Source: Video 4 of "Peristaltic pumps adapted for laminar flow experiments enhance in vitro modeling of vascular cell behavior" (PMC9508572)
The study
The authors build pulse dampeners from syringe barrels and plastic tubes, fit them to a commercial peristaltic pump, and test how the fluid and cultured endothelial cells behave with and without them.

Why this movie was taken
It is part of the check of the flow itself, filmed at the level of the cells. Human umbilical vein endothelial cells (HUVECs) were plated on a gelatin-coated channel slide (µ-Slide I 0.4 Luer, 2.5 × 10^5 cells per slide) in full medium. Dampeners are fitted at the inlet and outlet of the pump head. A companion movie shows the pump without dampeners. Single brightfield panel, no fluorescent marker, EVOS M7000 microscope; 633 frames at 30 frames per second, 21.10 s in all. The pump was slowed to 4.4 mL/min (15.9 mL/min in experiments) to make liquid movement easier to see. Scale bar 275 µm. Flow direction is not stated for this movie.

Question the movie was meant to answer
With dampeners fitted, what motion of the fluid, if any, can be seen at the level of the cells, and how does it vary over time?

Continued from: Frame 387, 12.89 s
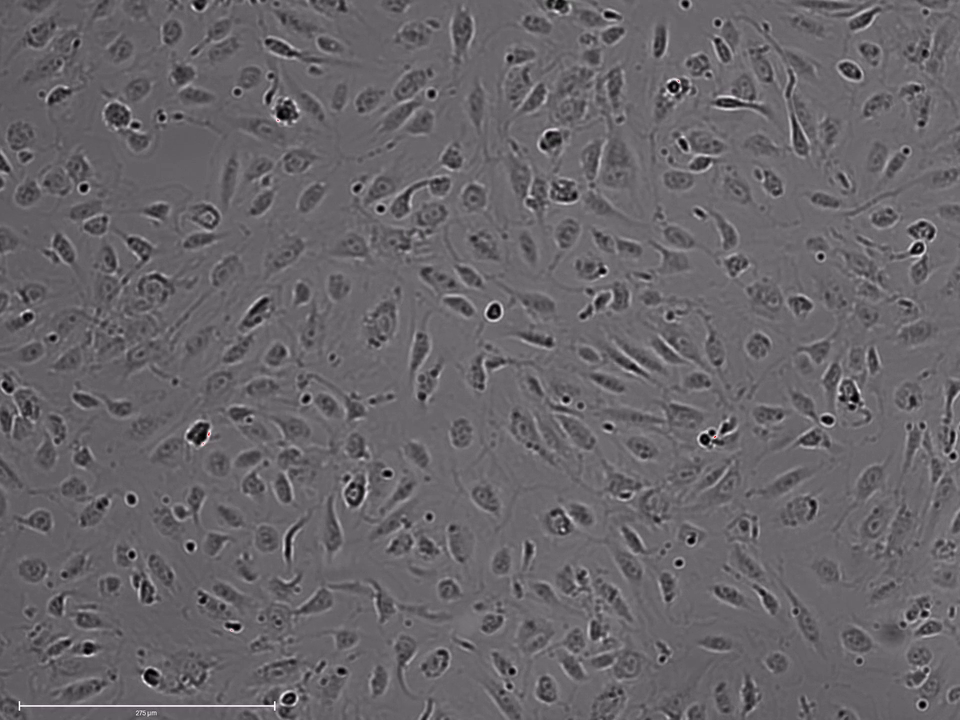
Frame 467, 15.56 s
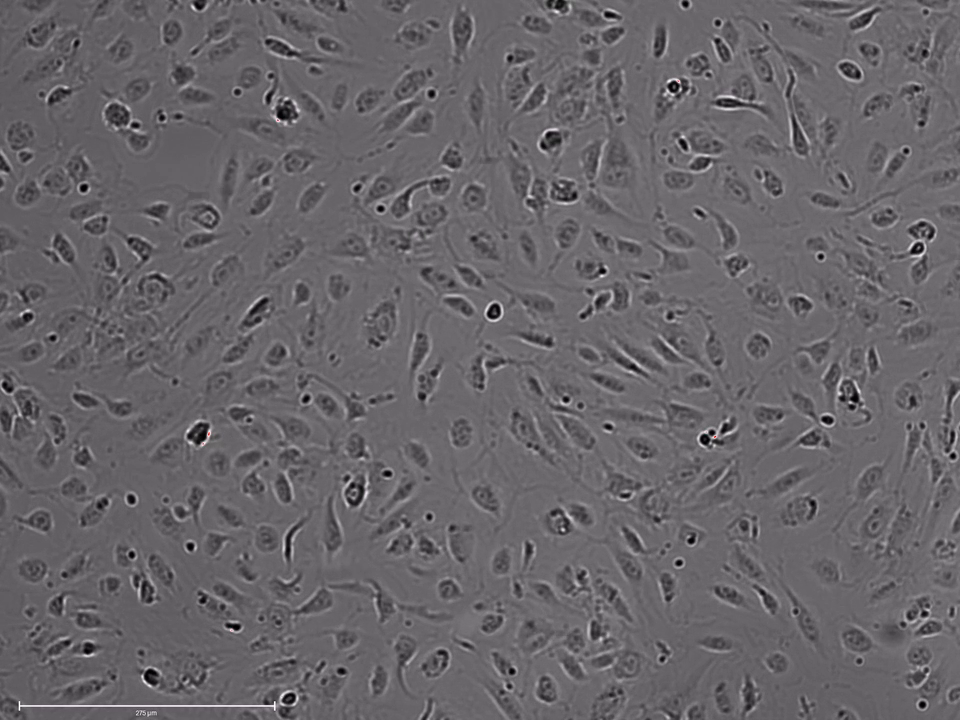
The medium completes a fourth slowing and then speeds up again. Particles reach their slowest near 13.3 s, having lost roughly 40% since about 12.2 s, and all nine followed through the change slow together. Over the next 1.5–2 s speed climbs back by about half. The slowing again comes about 4 s after the last, so the ripple is regular. At its lowest the flow still runs forward: about 51 particles cross, none backward, the slowest at about 0.5 mm/s.

The rounded, refractile cell and its ring-outlined counterpart recoil upstream by 0.2–0.3 µm at about 13.0–13.5 s, then drift downstream as flow recovers. Sharp recoil and slow creep suggest an elastic hold with viscous losses in the cell body or its tethers, though which is not shown. Spread HUVECs do not move measurably, so their broader adhesions hide the same ripple.

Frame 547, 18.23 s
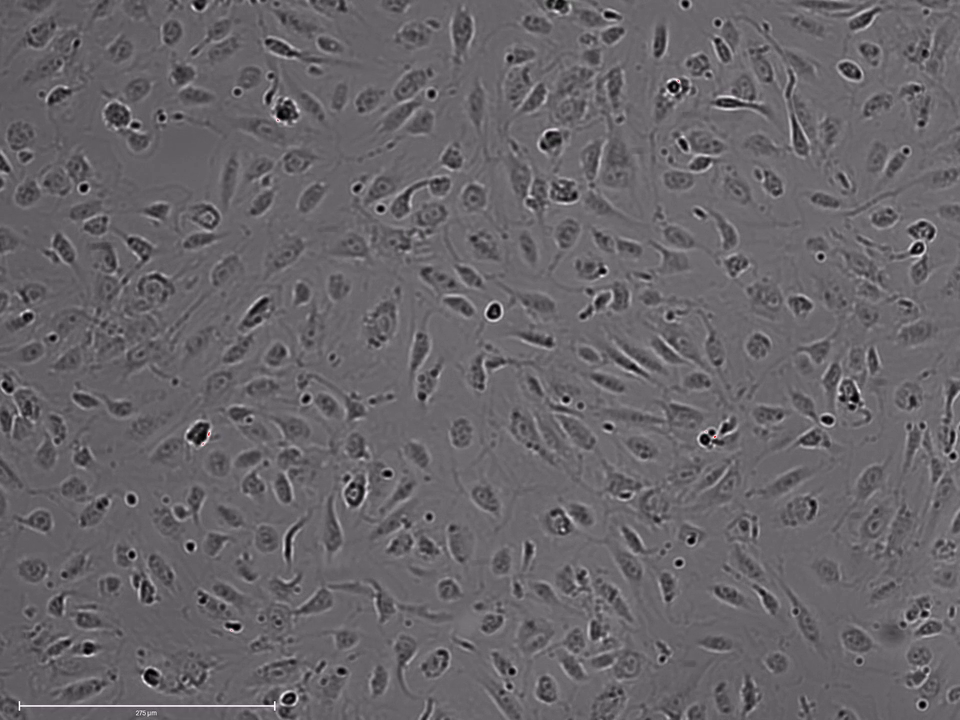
The medium goes through a fifth slowing, with its lowest speed near 17.2 s, and recovers by about 18.1 s. Particles lose roughly 30% between 16.6 and 17.4 s and then regain most of it. The estimate is less certain than at 13 s because only about eleven could be used. Flow still never stops or turns back, with about 47 particles crossing in the same direction.

The two loosely held cells recoil upstream again at about 17 s. They lie far apart yet move together, so a shared change in drag explains them better than separate activity of the cells. Spread HUVECs show no oscillation above a few hundredths of a micrometre, and no cell detaches. Active crawling would be far too slow to appear here, so this limit applies to passive yielding under drag and says nothing about motility or shear signalling.

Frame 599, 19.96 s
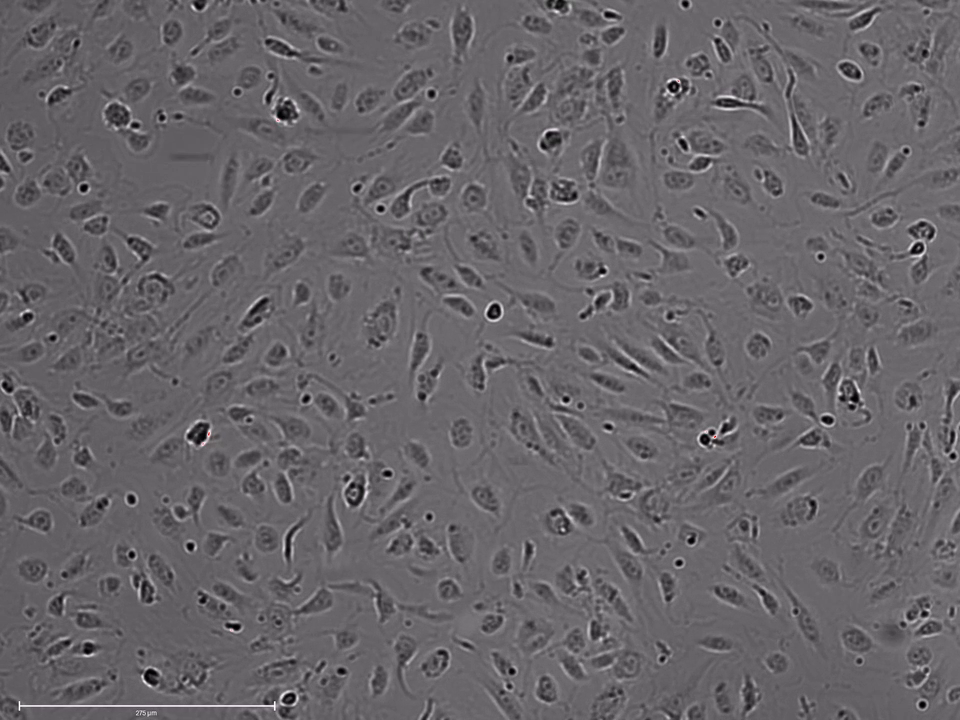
Medium flows over the HUVECs with no clear slowing in this interval. About 47 particles cross, all in the established direction, at a median near 1.4 mm/s, and those followed change speed little together. At 19.96 s a distinct dark streak, roughly 50 µm long, lies over the sparsely covered patch between spread cells, moving at about 2.8 mm/s. A fainter streak, about 80 µm long, lies a little farther along and moves at about 5 mm/s.

Because they share one exposure, pump phase cannot explain the difference. The longer streak was probably made by a particle about 9 µm above the floor, and the shorter by one near 5 µm, in slower fluid.

The two loosely held cells creep slightly downstream under the sustained drag. Spread cells, their processes and the other rounded cells hold position and focus while debris passes.

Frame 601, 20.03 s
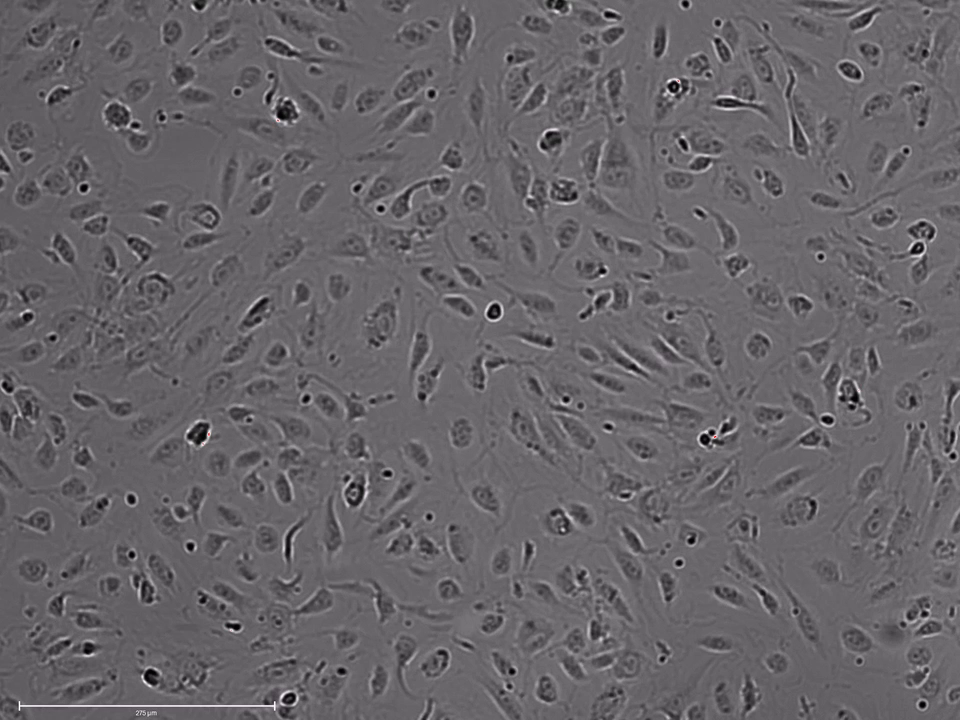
Medium continues over the HUVECs in the same direction. The distinct streak from the sparsely covered patch reaches a cell process nearer mid-field by 20.03 s, 194 µm along the same line, at 2.9 mm/s. Its unchanged length of about 50 µm and matching darkness make it almost certainly the same particle. The longer streak advances about 350 µm in the same time, at 5.2 mm/s. With the shear estimated earlier, the two would lie some 5 and 9 µm above the floor, so they sample fluid just over the cells.

A 50 µm smear at 2.9 mm/s means each exposure lasts at most about 17 ms, only part of the time between frames.

About eleven particles in view show the same direction, and neither the spread cells nor the rounded cells visibly shift as they pass. One step cannot show whether speed pulses.

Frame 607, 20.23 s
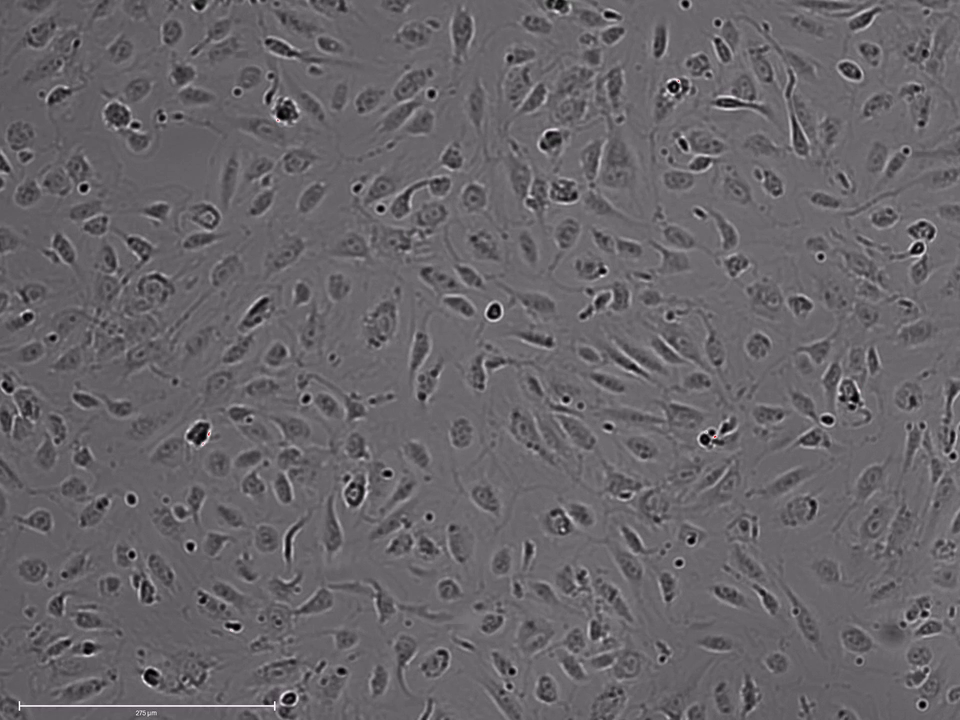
Medium keeps a steady pace over the HUVECs. The particle from the sparsely covered patch is visible at every sample, at 20.10, 20.16 and finally 20.23 s near the field's edge, always on the same line and with a streak of about 50 µm. Each 0.07 s step is close to 190–200 µm, so its speed stays at 2.8–3.0 mm/s across most of the field. It does not slow, and it therefore shows neither a pump pulse nor sinking toward slower fluid during this interval.

About 16 particles are in view, all going the same way, with a median near 1.5 mm/s. Because one particle keeps roughly one height over so short a time, its constant speed means nearly constant shear on the endothelium below.

Spread HUVECs, their processes and the rounded cells stay in place, as expected when drag is not changing.

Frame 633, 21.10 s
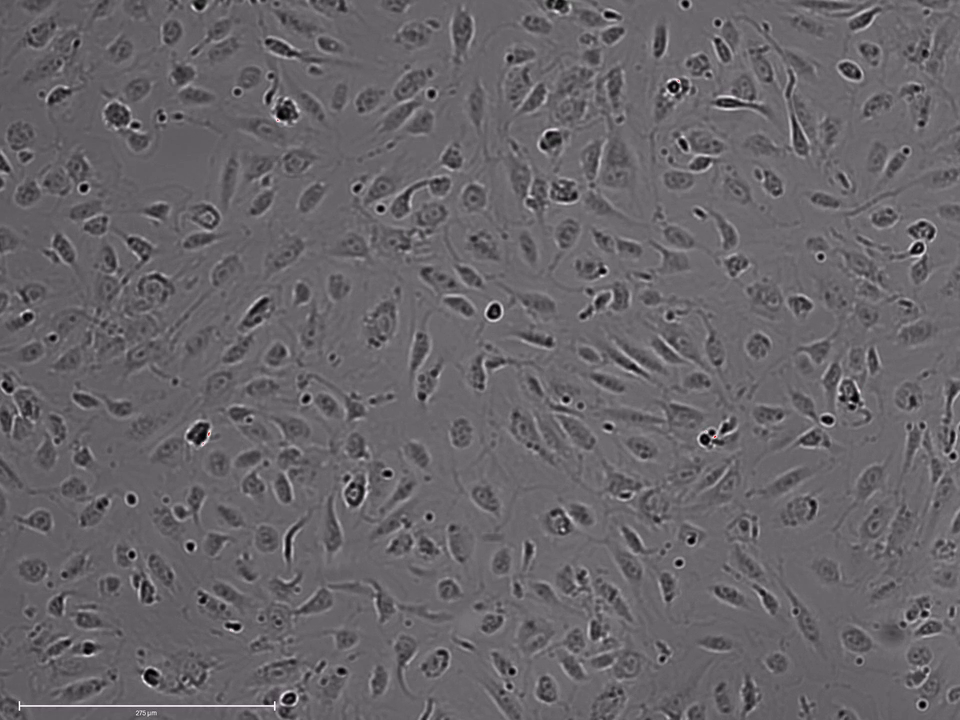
The medium slows once more as the movie ends. From about 20.5 s particles lose speed together, down by nearly half at 21.10 s, though only about 13 could be used. It follows the slowing near 17 s by a little under 4 s, as the earlier ones followed each other. The movie stops before any recovery. All particles still move forward, and the faint smear at 20.97 s is one of several in transit.

The two loosely held cells begin to recoil upstream by a fraction of a micrometre, while spread HUVECs stay fixed and nothing detaches. Over 21 s the system has therefore shown continuous, one-way flow with a repeated dip about every 3.9 s. The dampeners appear to fill most of the gap between roller pushes without removing it. Firm adhesion keeps this ripple from displacing spread cells, but their signalling could still respond to it, which an unlabelled movie cannot show.

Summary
HUVECs hold onto gelatin through adhesions and a tensed cytoskeleton while medium drags across their upper surface. Small dark particles about 6 µm across, probably debris or cell fragments, reveal the flow: about ten are detectable at any moment, mostly moving at 1–2 mm/s and some above 5 mm/s. Longer streaks and higher speeds go together within one exposure, as expected because fluid speeds up away from the cells. All particles followed travel one way, from the end with the sparsely covered patch to the opposite end. Flow never stops, but slows about every 3.9 s, near 1.1, 5.1, 9.1, 13, 17 and 20.8 s. Spread cells stay fixed to within a few hundredths of a micrometre. Two loosely held cells lean with the flow and recoil upstream by 0.2–0.3 µm at the slowdowns. In other work HUVECs align after about 6 h of shear (PMC5272905), whereas junctional kinases are activated within seconds (PMC11294477), so still cells may be sensing flow.

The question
With dampeners, the medium at cell level moves continuously in one direction with a modest, regular ripple. Particles followed through the clearest dips (4.8–5.6 and 12.2–13.4 s) lose roughly 40% of their speed together. Averaged over cycles, the fall is nearer a quarter, so the exact depth is uncertain. Between dips, as at 3.8–4.3 and 19.96–20.23 s, speed is nearly constant. None of 382 particles followed moved backward. In the undampened companion movie, the same analysis shows flow stopping and briefly reversing about every 3.8 s, and a loose cell recoiling by about 0.9 µm. The matching period points to the pump's rollers. Dampening therefore removes the stop and reversal but not all pulsation. This probably matters because disturbed flow lowers KLF2 and KLF4 in endothelium (PMC12072803). Both movies used a slowed pump, so the ripple at 15.9 mL/min is not shown.

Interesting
1. A rounded, refractile cell and a cell with ring-like outlines recoil quickly when flow slows and creep back slowly. I am confident of the movement, less so of its cause: elastic tethers with a viscous cell body, or few remaining adhesions. Paxillin staining and stepped flow would separate these, and such cells could serve as built-in shear gauges.

2. Small groups of spread cells lie parallel to one another, obliquely to the flow axis. Neighbour contact or crowding may set this local order, which flow would later have to override. I am fairly sure of the pattern, but not its cause. Tracking orientation for 24–48 h, with and without flow and with VE-cadherin blocked, would test it.

3. A few cells contain ring-like outlines around an inner body. These could be large vacuoles, one cell engulfing another, or overlapping cells. My confidence is low, since brightfield cannot tell them apart. Confocal stacks with membrane, nuclear and LAMP1 labels would, and static controls would show whether flow matters.

